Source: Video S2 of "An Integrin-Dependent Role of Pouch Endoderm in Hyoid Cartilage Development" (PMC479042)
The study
The authors examine how the head skeleton is patterned in zebrafish, comparing wild-type animals with an integrinα5 mutant and looking at pharyngeal endoderm, its pouches and neighbouring neural crest cells.

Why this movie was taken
It is a wild-type recording of the hyoid (second) arch in a live, anaesthetised fli1-GFP embryo, from 38 to 86 hours post fertilization at 28.5 °C. GFP (green) labels neural crest-derived cells of the pharyngeal arches; pouches appear as dark, non-expressing gaps. Single panel: one confocal depth, followed by hand through Z-stacks (2 µm steps) taken every 10 min; Video S1 is another depth of the same recording. Opening labels: 1, mandibular arch; 2, hyoid arch; p1 with arrow, first pouch. A red arrowhead marks hyoid crest-derived cells next to the pouch. Closing pseudocolours: blue, hyomandibula cartilage; red, ao/lo muscles; purple, opercle bone. No clock or scale bar is visible in the first and last frames; some frames are probably held still.

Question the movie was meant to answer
How do the crest-derived cells of the hyoid arch behave over the period when cartilage forms?

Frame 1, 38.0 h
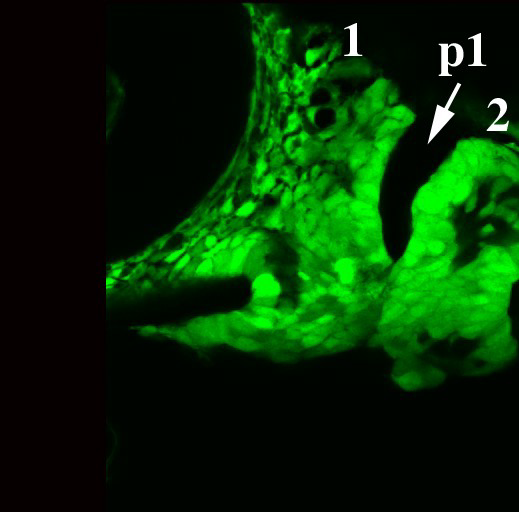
Neural crest-derived cells fill the first two pharyngeal arches at 38 h as packed mesenchyme, before any cartilage shape is recognisable. The mandibular and hyoid arches are held apart by the first pouch (p1), an outpocketing of pharyngeal endoderm that lacks fli1-GFP and so appears as a deep, sharp-edged cleft tapering to a point. Beyond its tip the crest masses of the two arches almost touch. Hyoid crest cells line the pouch as a continuous, brightly expressing band, several rounded cells thick, and surround GFP-negative areas that are probably mesodermal cores giving rise to arch muscle. Looser, angular cells border the large dark curve that is probably the eye; since fli1 also marks endothelium, the ring-like profiles in this region may be vessels.

In zebrafish generally, crest cells condense, switch on cartilage genes, then flatten and stack into chondrocyte rods and plates, while endoderm supplies signals that support their survival and patterning. The hyoid cells next to p1 are therefore well placed to receive such cues, though this frame cannot show signalling. No stacked chondrocytes or separate skeletal elements are evident yet. The recording will test whether pouch-adjacent cells stay put, rearrange or move as they build the hyomandibula.

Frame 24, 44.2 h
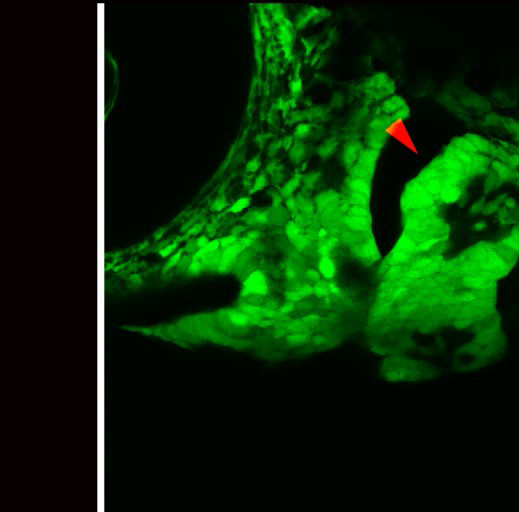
The hyoid crest cells are holding their place against the first pouch and have not yet begun to build recognisable cartilage. The arrowheaded cells still form an unbroken, strongly fli1-GFP-positive band several cells thick, with the same bend facing the pouch, and the GFP-negative area behind them, the presumed muscle core, persists. Toward the dorsal end of the band some cells look more elongated and sharply outlined, possibly an early change in packing, but there are no stacks of flattened chondrocytes.

The mandibular arch changes more. Its cells bordering the pouch now read as a neat row, while deeper cells are more separated by GFP-poor gaps, and a dark patch appears near the pouch tip. This could be mesenchyme loosening around developing muscle or other unlabelled tissue, though a slight change in depth could contribute.

Sustained contact keeps hyoid crest within reach of endodermal signals, which these images cannot show. The opening image is held until just before this point, so only about three recorded steps separate the two views, probably about an hour of development rather than six. The small change therefore does not show a long quiet period.

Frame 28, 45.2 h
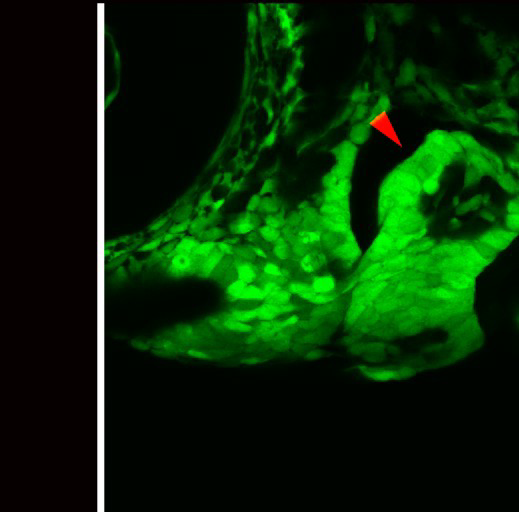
The hyoid crest cells stay together beside the first pouch as a cohesive sheet, with no sign yet of dispersal or of stacked chondrocytes. The arrowheaded band remains unbroken, though its bend into the pouch has become rounder, perhaps through small shifts in cell packing. Behind it, the GFP-negative area, presumably the muscle core, is more clearly framed by crest cells and contains a few separate, elongated fli1-GFP-positive cells. These could be crest-derived connective tissue or endothelium.

In the mandibular arch, the cells lining the pouch now form a narrow strip, because the mesenchyme behind its dorsal part gives way progressively to GFP-negative space. Developing muscle could occupy that space, but the cells along the presumed eye margin change appearance too, so a shift in optical depth probably explains much of it within an hour.

The dark patch near the pouch tip waxes, wanes and is now partly filled by bright cells, so my earlier suggestion that it reflected loosening mesenchyme is weakened.

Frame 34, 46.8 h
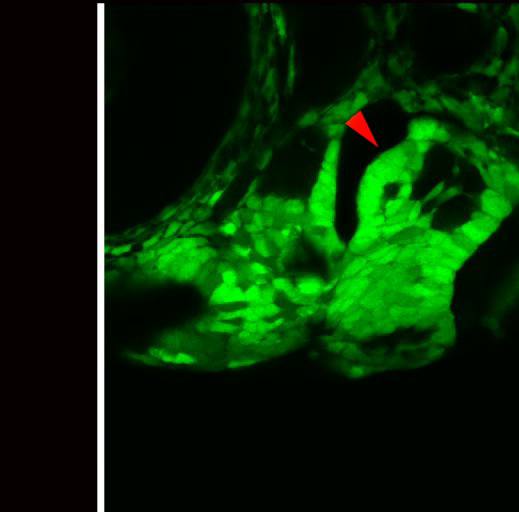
The hyoid crest cells are reorganising around unlabelled tissue while keeping a continuous front against the first pouch. Just behind the arrowheaded band, which was solid, a small GFP-negative pocket opens and then persists as it becomes larger and sharper, leaving a thinner layer of crest cells facing the pouch. The gradual growth favours a real rearrangement, although an abrupt change in packing at the start of the interval suggests some shift in depth. The pocket could hold mesodermal muscle precursors being enclosed by crest, or a vessel.

Elongated GFP-positive cells now bridge the larger presumed muscle core and divide it into compartments. They are probably crest cells becoming muscle connective tissue, though fli1-positive endothelium remains possible.

Below the pouch tip, slender hyoid cells lie obliquely side by side. This alignment could precede cartilage stacking, but there are no clear chondrocyte stacks yet. The mandibular strip lining the pouch stays intact and narrows dorsally.

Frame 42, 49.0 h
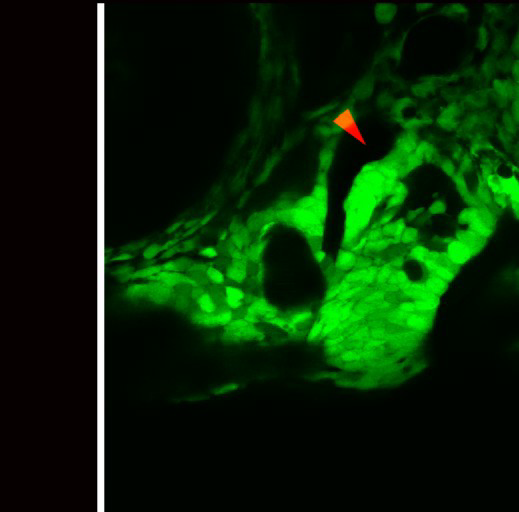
The hyoid crest cells beside the first pouch compact into a single dense mass. At 46.8 h the arrowheaded band still shows rounded cells around a pocket. By 49.0 h it is a smooth, bright spindle in which few cell borders can be seen, and display clipping affects only a small part of it. This is what a precartilage condensation should look like as cells pack closely beside the pouch, although adhesion and cartilage genes are not reported here. The pocket behind the spindle collapses to a slit but does not close, and slender crest cells lie along it. In zebrafish, hyomandibula chondrocytes already express sox9a by 48 h (PMC11919851), so this timing fits.

Mandibular crest now surrounds a large GFP-free space near the pouch tip. It opens from a small patch to a sharp-edged oval mostly within the first hour, then enlarges only slightly. Its thin, locally bright fli1-GFP-positive rim suggests an endothelium-lined vessel or sinus more than muscle, though depth contributes.

A small round GFP-free profile appears deeper in the hyoid arch, and a dim area beside it shows at 48.5 h and fades again. Ventrally, slender cells remain obliquely aligned, without chondrocyte stacks.

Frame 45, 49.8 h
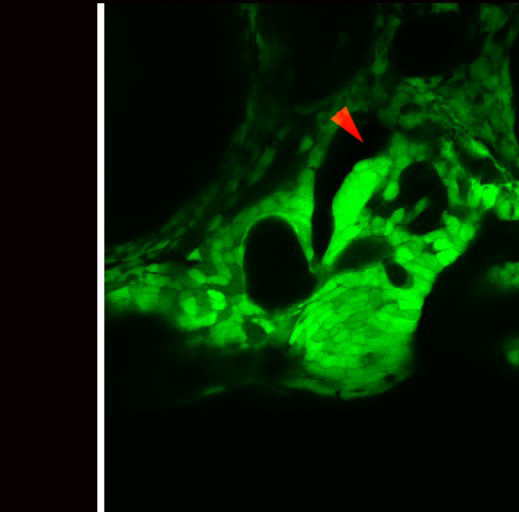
The hyoid crest is resolving into two cell groups at this depth: a compact band on the first pouch and a larger ventral mass. A GFP-poor, spindle-shaped area darkens between them just behind the pouch tip until crest cells curve along its lower edge. Its dim interior, unlike the black, smooth-edged holes, suggests weakly labelled or unlabelled cells, possibly mesodermal muscle precursors, rather than a vessel lumen. A similar dim area showed briefly at 48.5 h and had faded by 49.0 h, so a drifting depth explains its coming and going better than newly opened tissue.

The arrowheaded cells stay tightly packed on the pouch as the smooth spindle they formed by 49.0 h, consistent with a condensing cartilage precursor. The slit behind them widens toward the presumed muscle core, which keeps enclosure of unlabelled tissue plausible.

The small round profile deeper in the arch becomes oval and larger, and the mandibular space keeps its smooth rim, both compatible with vessels. Chondrocyte stacks are still not evident.

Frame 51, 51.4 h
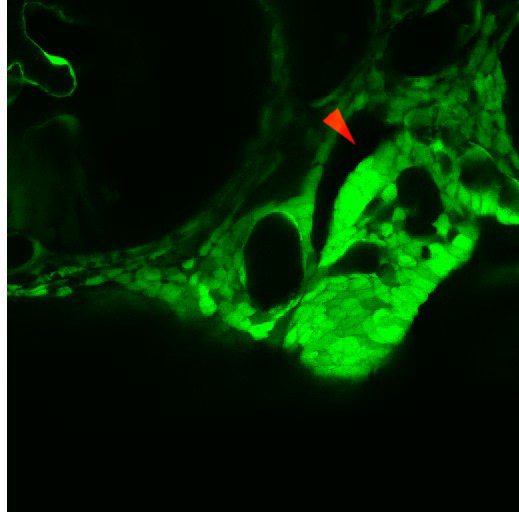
The hyoid crest beside the first pouch keeps its compact strip, which extends dorsally as it runs into fainter crest cells there. Its dorsal part stays about equally wide throughout, so the strip is not becoming slimmer, while the pouch beside it narrows. Recruitment from dorsal crest or intercalation of condensing cells could lengthen it, but depth drifts too, as a superficial ventral layer vanishes early on. The ventral mass now shows more polygonal than slender cells, without chondrocyte stacks.

The spindle-shaped area between the two groups shrinks, then reappears at 51.1 h as a black, smooth-edged space briefly reaching toward the oval profile deeper in the arch. This favours a vessel crossing the plane over the muscle precursors I proposed. The mandibular space fluctuates in shape but keeps its thin bright rim, again fitting endothelium.

The GFP-positive cells bridging the presumed muscle core largely disappear, so its compartments were not lasting. A wider view now reveals thin fli1-positive loops, probably ocular vessels, supporting the eye identification.

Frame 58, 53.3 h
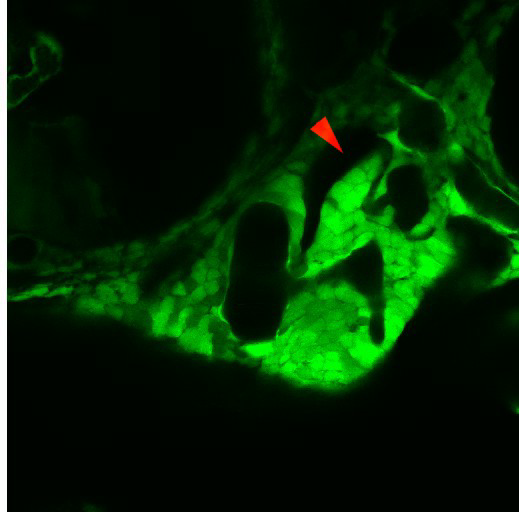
The hyoid crest keeps its two cohesive populations, while repeated changes in depth reveal how they sit around unlabelled tissue. The arrowheaded band stays against the first pouch throughout. Slender crest cells lie parallel behind it, separated by slit-like gaps around 52.5-53.0 h, as if a compact condensation were becoming distinct from looser mesenchyme. That boundary is not secure: the band looks broader and more openly polygonal at 53.3 h, when an abrupt, field-wide change points to a new plane.

In the ventral mass, elongated cells curve around a dimmer core, probably a second cartilage condensation, but neither group shows clear chondrocyte stacks.

The space between them bends around the ventral mass by 51.7 h, pinches, turns hazy and shrinks, then reappears large and black in the new plane, almost meeting the mandibular space. Branching vessels or sinuses would fit, but its hazy phases keep unlabelled muscle precursors possible, so I leaned too firmly toward a vessel. Its apparent enlargement cannot be read as growth.

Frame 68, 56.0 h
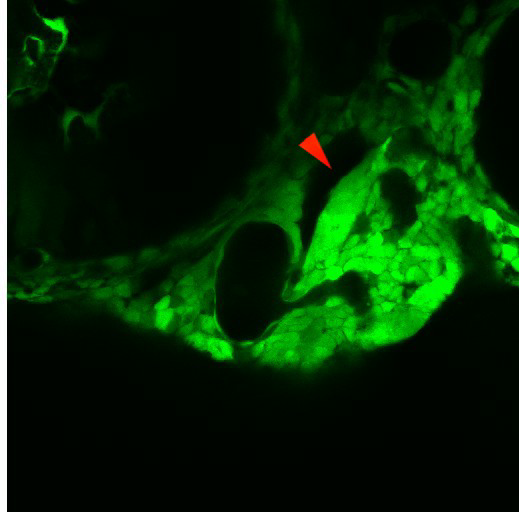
The hyoid crest beside the first pouch holds the compact condensation it formed by 49 h, probably the hyomandibula precursor. Through every change of depth, the arrowheaded cells keep their front on the pouch, and the dorsal strip stays about the same width, smooth-edged with few visible cell borders, as expected of tightly packed cells. Slits and slender cells, perhaps an early perichondrium, mark off its dorsal part from the looser, rounded mesenchyme behind. A similar compact strip appears at 54.1 h, so I now trust the boundary I doubted at 53.3 h. Flattened, stacked chondrocytes are still not evident.

The ventral hyoid mass, by contrast, thins by about a fifth from 54.4 h. Its cells could be extending away or leaving the plane as the arch grows, and depth alone could also do this.

The black space between the two hyoid groups shrinks and blurs at 54.1 h, returns large, then shrinks again at 56.0 h as surrounding cells also change, so depth explains this better than opening and closing. By 55.4 h it appears to run into the mandibular space, supporting connected vessels or sinuses. The mandibular space keeps its thin rim and nearly the same area, so there is no sign of dilation here.

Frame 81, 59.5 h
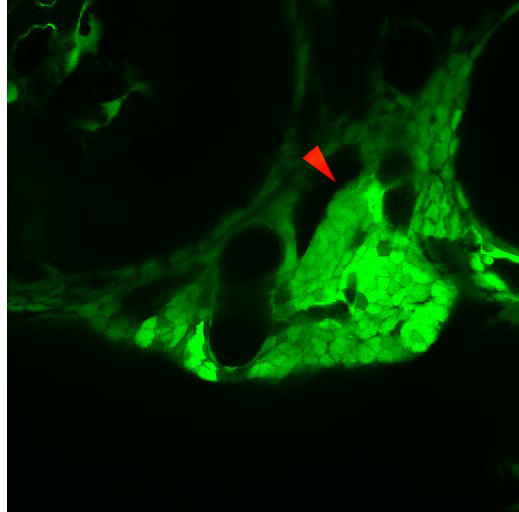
The hyoid crest is sorting into more distinct territories. The arrowheaded condensation keeps its front on the first pouch at about the same dorsal width, while from 57.8 h its fli1-GFP becomes more even and progressively dimmer than in the cells behind. That could be early chondrogenic differentiation, but the mandibular wall across the pouch dims as well, so depth is a strong alternative. Fine cell borders are visible within the strip, but chondrocyte stacks are still not clear.

Behind it, the loose mesenchyme becomes a tightly packed field of bright polygonal cells. By 57.0 h, large, very bright cells line up along the posterior margin of the arch and stay there. They are possibly skeletal precursors, and the opercle is one candidate. Two dim polygonal cells persist within the field from 57.8 h, so the plane is probably fairly steady by then.

The ventral mass shrinks from a rounded block to a thin ventral sheet, mostly by 58 h, perhaps as its cells extend out of this plane. The space above it loses its broad inner end by 57.0 h and remains mainly a slit. From 58.4 h a thin bright cell curves around its inner tip, which supports an endothelial lining. The mandibular space lengthens ventrally and narrows slightly, so simple dilation is unlikely.

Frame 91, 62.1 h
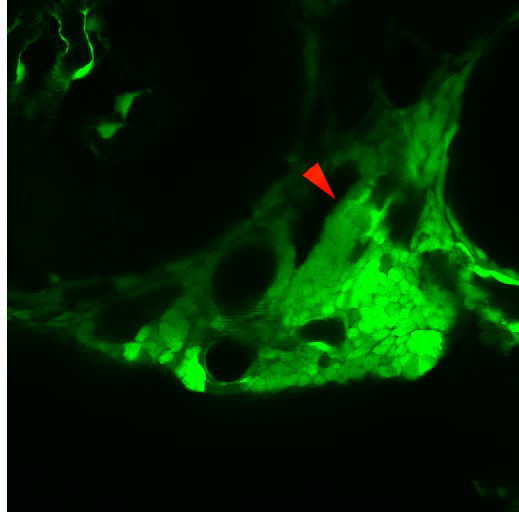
The hyoid condensation beside the first pouch is becoming a more discrete element while its crest cells keep their pouch front. The arrowheaded strip stays even through several changes of depth and falls to about half the fli1-GFP brightness of the field behind it. The mandibular wall across the pouch fades over the same hours, so deeper or more screened tissue explains the dimming at least as well as early chondrogenic differentiation. A GFP-poor slit along its posterior side, clearest at 60.8-61.6 h, and bright cells around its dorsal end help separate it from the mesenchyme, perhaps as early perichondrium or connective tissue. Clear chondrocyte stacks are still not visible.

The posterior polygonal field keeps its two dim cells, so neighbours are largely holding position. At its posterior margin the brightest cells appear as a compact cluster at 62.1 h, still only an opercle candidate.

The mandibular space alternates between one elongated opening and two chambers. The ventral lengthening I described was therefore probably two connected spaces in one plane. Horizontal streaks across the partition suggest movement during scanning, compatible with a pulsing vessel wall.

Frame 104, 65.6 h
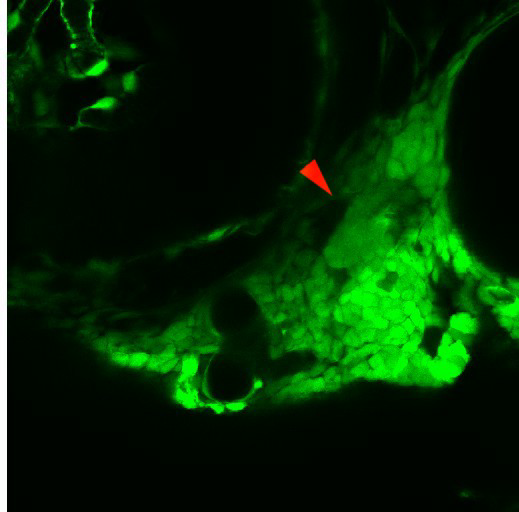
The brightest fli1-GFP cells at the posterior margin of the hyoid arch rearrange from a compact cluster into an arc around a GFP-free space. The space appears inside the cluster around 63.7 h and enlarges through 65.1 h while a dim landmark cell in the neighbouring field stays put, so real rearrangement is likely, though depth still contributes. A vessel, unlabelled tissue or matrix could fill it. An arc of cells around a cavity weakens my opercle suggestion, since nothing here identifies them as osteoblasts.

The arrowheaded condensation stays even and dimmer than its neighbours, and from 65.1 h it shows a blunt, rounded ventral end. That fits a discrete hyomandibula precursor more than a continuous strip, but at 65.6 h the pouch cleft nearly vanishes and other cells fill its former tip, so the plane has changed. Chondrocyte stacks remain unclear. Just behind it, the GFP-poor area, a candidate muscle site, hazes over after 64.5 h, probably for the same reason.

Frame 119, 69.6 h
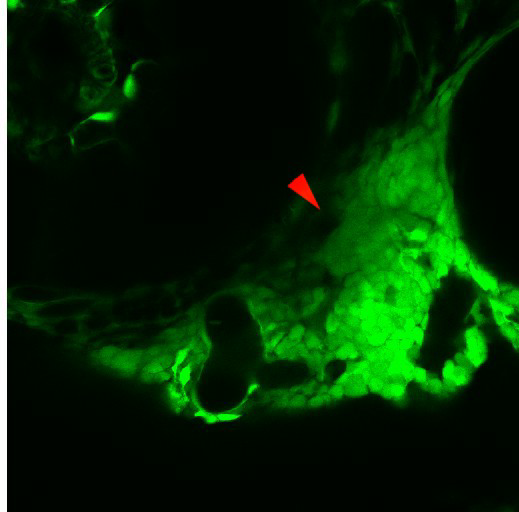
The brightest fli1-GFP cells at the posterior margin of the hyoid arch spread from a thick hook into a narrower arc as the GFP-free space they border lengthens. The small gap inside the hook joins the hazy area dorsal to it by about 67.5 h, then becomes a long, black, sharp-edged space by 69.1 h. A dim landmark cell in the neighbouring field persists, so rearrangement or fluid expansion probably contributes, as well as depth. A vessel or cavity fits the sharp outline, but unlabelled opercular muscle is also possible.

The hyomandibula candidate keeps its blunt ventral end through 68.3 h, so I now trust that outline more than at 65.6 h. Its edges then blur as the plane changes, and chondrocyte stacks are still unclear. Behind it, the hazy candidate muscle site fills in at 69.1-69.6 h, while thin bright cells outline a small hole that has persisted since 66.4 h, suggesting an endothelium-lined vessel. The mandibular chambers now form one waisted opening, again suggesting they connect.

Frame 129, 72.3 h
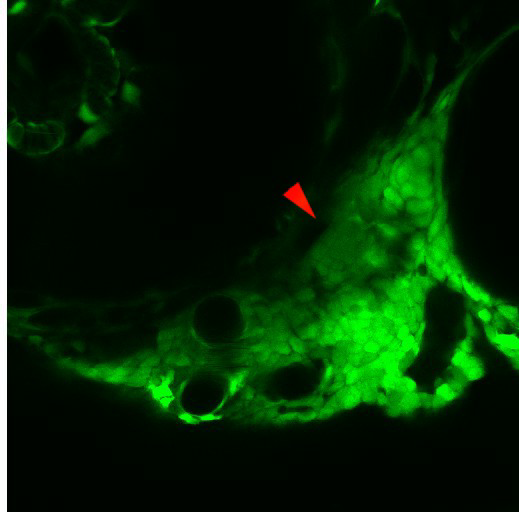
The hyoid crest keeps its pouch-side condensation, while a group of large cells at the dorsal end of the arch, beside the presumed otic vesicle, becomes better outlined as rounded cells. These are not new: large cells lay there side by side at 65.6-67.0 h and at 70.2 h, so they come in and out of a sharp plane rather than appearing now. They could be enlarging chondrocytes, but they do not form clear stacks, and field-wide changes after 70.4 h point to a new plane. The even, dim hyomandibula candidate stays beside the pouch. Behind it, the bright-rimmed, vessel-like hole is replaced by irregular crest cells around a widening GFP-poor area, again a candidate muscle site.

The mandibular opening resolves between 70.4 and 71.0 h into two round, thin-rimmed chambers, which then become more clearly separated. Streaks across the partition recur, still compatible with a moving vessel wall. The oval space beside them enlarges gradually from 71.0 h.

The bright posterior cells hold their arc around a persistent space, suggesting that its earlier lengthening has slowed. The dim landmark cell is lost after 71.5 h, so small shape changes here are not secure.

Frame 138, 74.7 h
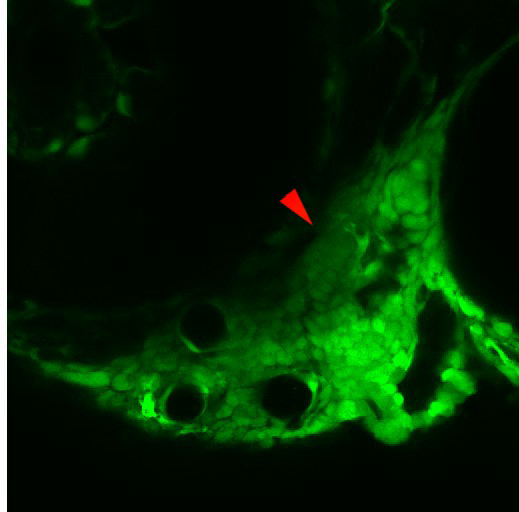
The hyoid crest keeps its pouch-side condensation as fli1-GFP-positive cells and GFP-poor tissue become more distinct behind it. Branched bright cells with thin processes appear along the condensation's posterior edge at 72.9 h and return after a brief change of plane around 73.1 h. They could be endothelium or connective tissue linking cartilage to muscle. Beside them, the GFP-poor candidate muscle site darkens and sharpens from 73.9 h, a plausible place for opercular muscle.

The large dorsal cells persist, again showing that they are not a single-plane oddity; a few lie crosswise below the largest, a possible hint of chondrocyte stacking, but no clear column.

At the posterior margin, a slit opens within the bright cells' ventral bulge. It is a small gap at 72.6 h and roughly triples in length between 72.6 and 74.7 h, through the plane change. A dim cell bordering the main space stays visible, favouring local rearrangement.

The mandibular chambers join at 73.1 h and separate again, as expected of connected spaces sampled at different depths. The ventral one then looks smaller, while the neighbouring oval space becomes larger and rounder.

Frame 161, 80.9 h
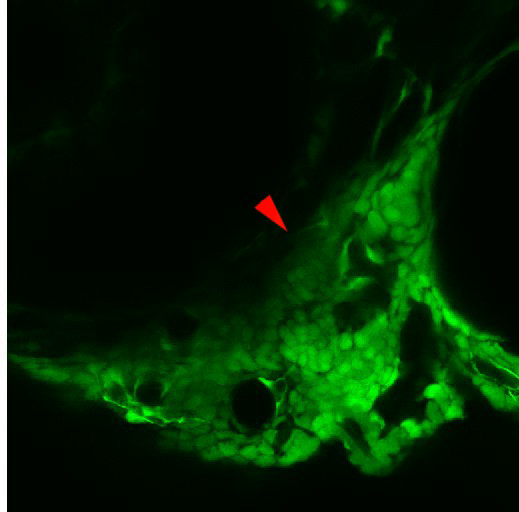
The bright fli1-GFP cells at the posterior margin of the hyoid arch are building a longer ventral projection. The slit that opened within it persists and lengthens by about half, mostly after 79 h, with cells along both flanks. Steady growth across changing planes favours real rearrangement. Cells flanking a narrow unlabelled strip could be osteoblasts on opercle matrix, since the zebrafish opercle starts as a linear spicule lined by osteoblasts (PMC2832765). I may therefore have dismissed the opercle too readily at 65.6 h, though a vessel is also possible. Across the adjoining large space, the rest of the bright arc is already thinning into a chain of small, rounded cells by 77.7-79.3 h.

The hyomandibula candidate stays by the pouch, with no sign of its cells dispersing. It is dim, but at 77.7-79.3 h narrow cells show side by side around its ventral end, the first packing there that could be early chondrocyte flattening. From 77.7 h, the nearby polygonal field also shows a row of cells side by side at its dorsal edge. The large dorsal cells persist.

The candidate muscle site hazes over around 77.7-78.8 h, then clears, so its borders are still set by depth. The dorsal mandibular chamber fades, briefly rejoining the ventral one at 78.8 h.

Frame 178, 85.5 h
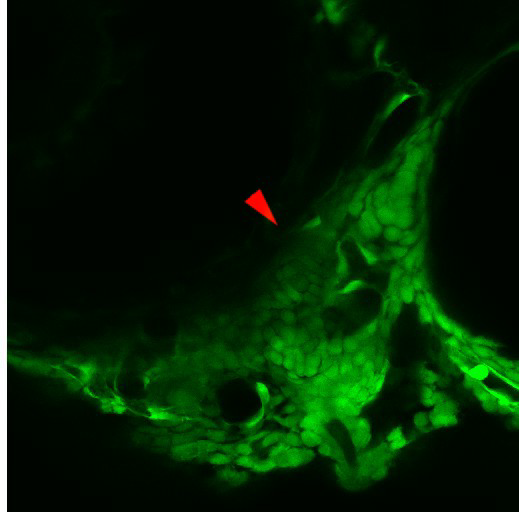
The hyoid crest mostly keeps its neighbours while cell packing holds patterns expected of cartilage. Beside the first pouch, narrow fli1-GFP-positive cells still lie side by side around the ventral end of the dim hyomandibula candidate, as they did at 77.7-79.3 h, and by 83.3 h they curve around a rounded centre. In the adjoining bright field, cells line up around the edge of a second rounded group, clearest at 82.5-84.7 h. Both would fit chondrocytes beginning to flatten and align, more convincingly than the earlier hints, though many cells remain oval, a long column is missing and depth affects clarity. The large dorsal cells persist.

At the posterior margin, the slit lengthens further and keeps cells along both flanks, still compatible with osteoblasts on opercle matrix. Across the large space, the bright arc keeps breaking up into smaller, separated cells, so not all of it is consolidating.

The oval space beside the mandibular chambers gains a bright crescent along one side from 82.5 h, and its edges streak in some frames, supporting a pulsing, endothelium-lined vessel. The candidate muscle site clears again at 85.5 h, with depth a likely contributor.

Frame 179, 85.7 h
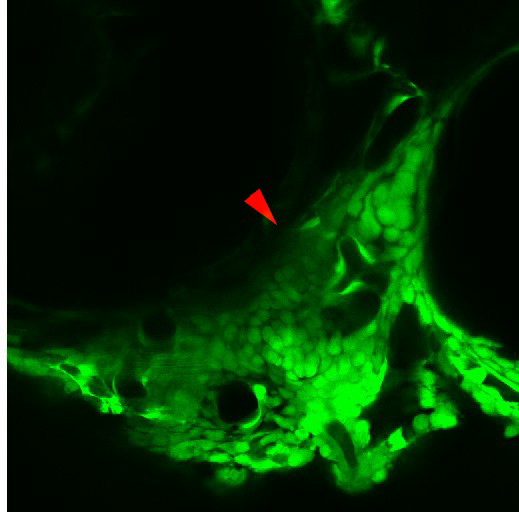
The hyoid crest cells keep their arrangement over this short interval. fli1-GFP brightens at once across both arches, by about 40%, while the outlines barely move, so this is probably a change in imaging or a small depth shift, not a rise in expression. The same elongated cells still sit side by side around the edge of the rounded group in the bright field, so that packing is not a single-frame impression and remains compatible with early chondrocyte stacking. In the dimmer hyomandibula candidate, many of the better-lit cells look oval or polygonal rather than flattened, so any stacking there is at most beginning.

The posterior slit keeps its shape and flanking cells. Its interior looks dim rather than fully black like the adjoining space, which could mean matrix, as in an opercle, or just out-of-focus light. Streaks recur between the mandibular chambers, whose rims sharpen, again compatible with pulsing vessels.

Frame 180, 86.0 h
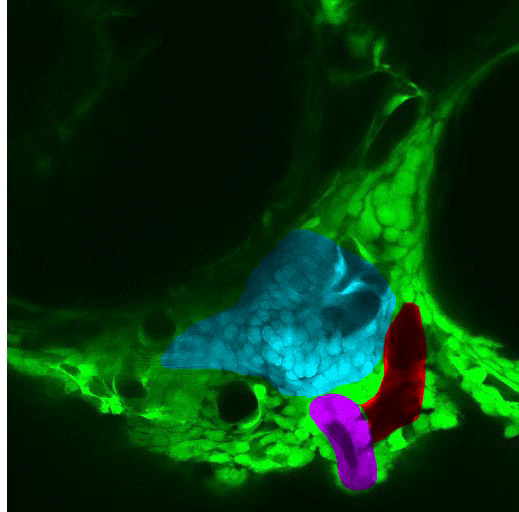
The hyoid crest does not visibly change here; the authors' closing overlay instead identifies what it has built. The hyomandibula includes both the dim pouch-side condensation and the adjoining bright polygonal field, so I was wrong to confine its precursor to the dim strip. It also takes in a tapering arm of dim polygonal cells that reaches forward toward the mandibular arch, which I had not followed. The underlying cells remain rounded or polygonal and closely packed, some side by side, without long columns.

The GFP-poor area I called a candidate muscle site lies inside the hyomandibula outline. It is more likely an opening through the cartilage, perhaps the foramen that carries the facial nerve in zebrafish (PMC11919851). The ao/lo muscles instead occupy much of the posterior GFP-free space, so unlabelled muscle, not a vessel or cavity, explains that part. In zebrafish the adductor operculi starts making myosin at about 68 h and the levator operculi at about 85 h (PMC2270811), which fits a space that opened before 70 h. The opercle label covers the slit and its flanking cells, supporting osteoblasts on matrix. The large dorsal cells fall outside the hyomandibula, so they are not its chondrocytes by this outline.

Overall, hyoid crest held its place beside the first pouch and reorganised locally into cartilage, with bone and muscle forming alongside.

